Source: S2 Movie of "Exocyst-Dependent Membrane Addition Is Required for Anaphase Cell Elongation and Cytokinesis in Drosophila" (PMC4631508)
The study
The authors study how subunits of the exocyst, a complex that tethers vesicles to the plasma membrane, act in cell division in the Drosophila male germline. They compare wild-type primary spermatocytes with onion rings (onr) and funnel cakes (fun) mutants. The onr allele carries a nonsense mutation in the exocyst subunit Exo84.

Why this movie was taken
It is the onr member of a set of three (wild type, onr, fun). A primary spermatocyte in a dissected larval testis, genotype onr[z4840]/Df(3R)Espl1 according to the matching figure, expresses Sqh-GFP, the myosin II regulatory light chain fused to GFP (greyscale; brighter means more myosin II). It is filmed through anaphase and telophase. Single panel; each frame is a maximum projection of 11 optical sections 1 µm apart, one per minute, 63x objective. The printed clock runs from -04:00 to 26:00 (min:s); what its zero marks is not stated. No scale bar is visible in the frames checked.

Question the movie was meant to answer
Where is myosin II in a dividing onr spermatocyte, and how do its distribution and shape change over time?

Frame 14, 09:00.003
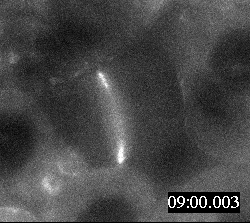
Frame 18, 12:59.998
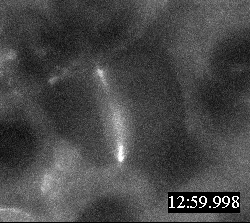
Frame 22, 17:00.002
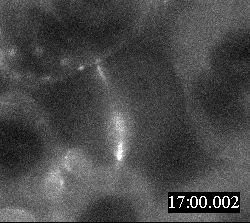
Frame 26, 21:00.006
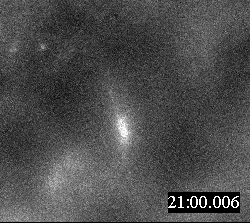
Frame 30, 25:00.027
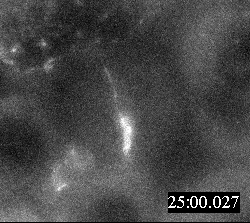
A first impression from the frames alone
The stalled ring becomes lopsided instead of relaxing evenly. Seen: both Sqh-GFP foci are bright and compact at 09:00. One then thins and dims, while the other stays bright and a dense patch forms beside it. After refocusing at 22:00, a dense rod continues into a thin thread while nearby structures are sharp. Known: Sqh exchanges slowly at the wild-type furrow (PMC8870657), so uniform fast turnover is not expected. Inference: a ring that cannot close may break symmetry, because a sector that loses anchoring or membrane supply sheds filaments while the other sector keeps them. Exo84-dependent delivery may therefore act sector by sector. The fun ring also dims on one side late, so this may be a shared late state of stalled rings. Tilt, or myosin outside the imaged depth, could exaggerate the asymmetry.

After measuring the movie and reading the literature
A stalled division ring fails on one side
In one filmed fly sperm-precursor cell lacking a vesicle-tethering protein, the myosin ring that should pinch the cell in two forms evenly, stalls, and then loses most of its myosin from one edge while the opposite edge stays bright.

What could not be tested comes first: there is one onr cell, no z-stack, and no membrane or anillin marker, so the cause is inferred.

A dividing cell is pinched by a ring of actin and myosin. In this onr (Exo84) spermatocyte the ring forms evenly and hardly closes. Its two bright ends are equal from frames 9 to 13 (ratio 0.95-1.00). The upper end then fades steadily; by frame 23 its box holds a quarter of the lower's signal, against 0.84 at frame 13. Frames are contrast-stretched, so I rely on within-frame ratios.

The main worry was focus. An edge leaving the focal range should blur as it dims. It does not: its width stays at 3.0-3.9 pixels while its amplitude falls from 135 to 43, and the same fit does detect blur in the middle patch. The loss at that edge is therefore real in this plane, although cell rotation could still bring a dimmer sector into view.

One part of the first reading weakens. The 'dense patch' keeps a constant fitted area while narrowing, so it is largely ring surface coming into focus rather than proven accumulation. The rod after frame 27 is probably another chord of the ring; it is lopsided in the same direction, but the asymmetry does not grow further.

The fun (Sec8) ring also becomes one-sided: integrated ratio at most 1.00 until frame 11, then 1.65-2.34 in frames 18-23, though its peak ratio fluctuates. That makes 2 of 2 stalled rings. The single wild-type ring shows no steady drift, but it closes off-centre and briefly reaches 1.66, so modest asymmetry alone is not a mutant trait.

The simplest account is that a ring unable to constrict gives way on one side and the furrow slips back there. The fading end moves inward and then outward. The source already reports 'furrow regression and contractile ring rupture' (n = 8 per genotype), and Fig 3A shows the lopsided ring without naming or measuring the side. A 2024 study of COPII-depleted spermatocytes describes the same order of events: even ring, myosin lost from one side, furrow regression, read as lost membrane anchoring. Syndapin mutants show asymmetric furrows that regress.

What is left as new is small: a measured one-sided failure in one Exo84 and one Sec8 mutant cell. Sector-by-sector Exo84 delivery is not supported; a general deficit with a chance weak point fits equally well, and the paper's wild-type Sec8 and Exo84 images show no sectors that would suggest it. Full-depth two-colour imaging of many cells would be needed.

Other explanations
(1) Defocus, tilt or z-drift as the main cause: about 10%, lowered after a check. For: the stack does not cover the whole ring, the middle patch narrows as if approaching focus (sigma 7.3 -> 5.7), focus changes at frames 24-27. Against: the fading end keeps its sharp width while losing two thirds of its amplitude, puncta beside it sharpen (25 -> 62), the second slice is lopsided the same way. A rotation that swaps a bright sector for a dim one within the in-focus plane would escape this test.
(2) Ordinary eccentric closure as in wild type: about 10%. For: wild type ends off-centre, with transient half/half ratios to 1.66, and a wild-type telophase in S2 Fig has an off-centre midzone. Against: the onr lower edge barely advances and the difference grows steadily for 10 minutes.
(3) Myosin flows from the faded edge into the patch: about 5% as the sole account. For: box sum middle/lower rises to frame 19. Against: the patch's fitted area is flat while the upper end loses two thirds. Projection cannot prove conservation or loss.
(4) Bleaching or display scaling: under 5%; neither produces a threefold change in a within-frame ratio.

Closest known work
Nearest: PMC11050551 (opened): Sar1/COPII-depleted Drosophila spermatocytes. The MLC-GFP ring forms, furrowing starts, GFP disappears from the lower cleavage site, the furrow returns; fixed myosin and F-actin remain on one side only, and septin and anillin are removed from one side; read as lost anchoring. Same cell type, Sqh-GFP and order of events; differs in gene (ER-exit coat, not exocyst). Left as new: only that Exo84 and Sec8 mutant rings (1 cell each) fail on one side with a measured time course.
PMC3758542 (opened): Syndapin mutant spermatocytes; furrow ingression often asymmetric, then regressing (85.7%, n = 7); membrane, not myosin.
PMC4006750, PMC5303273 (opened): GOLPH3 and Rab1 mutants; fragmented or unconstricted myosin rings; sidedness not described in the passages read.
PMC12013513 (opened): C. elegans, about 1.5-fold myosin enrichment at the leading edge of a normally closing ring.
PMC8870657 (opened): review; Sqh exchanges slowly in the wild-type spermatocyte furrow and loses association with it without anillin.
PMC10709429 (abstract only): asymmetric closure linked to suppressed cortical flow.

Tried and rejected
Raw brightness over time: rejected, each frame is display-stretched. Fixed-axis kymograph of fun: that ring drifts off the axis, so foci were tracked instead. Fixed-axis wild-type end ratios after frame 3 (up to 79): artefact of the ring leaving the end window. fun frames 24-39: not counted, field shift and a second bright segment at frame 24. onr frames 24-26: out of focus. 'Dense patch forms' as new accumulation: not supported by its flat fitted area. Early wide-band fits (middle regions, frames 8-12) hit the width limit or vary and are not used. S5 and S6 for myosin: not testable. Exocyst literature search returned only the source as a spermatocyte exocyst study.

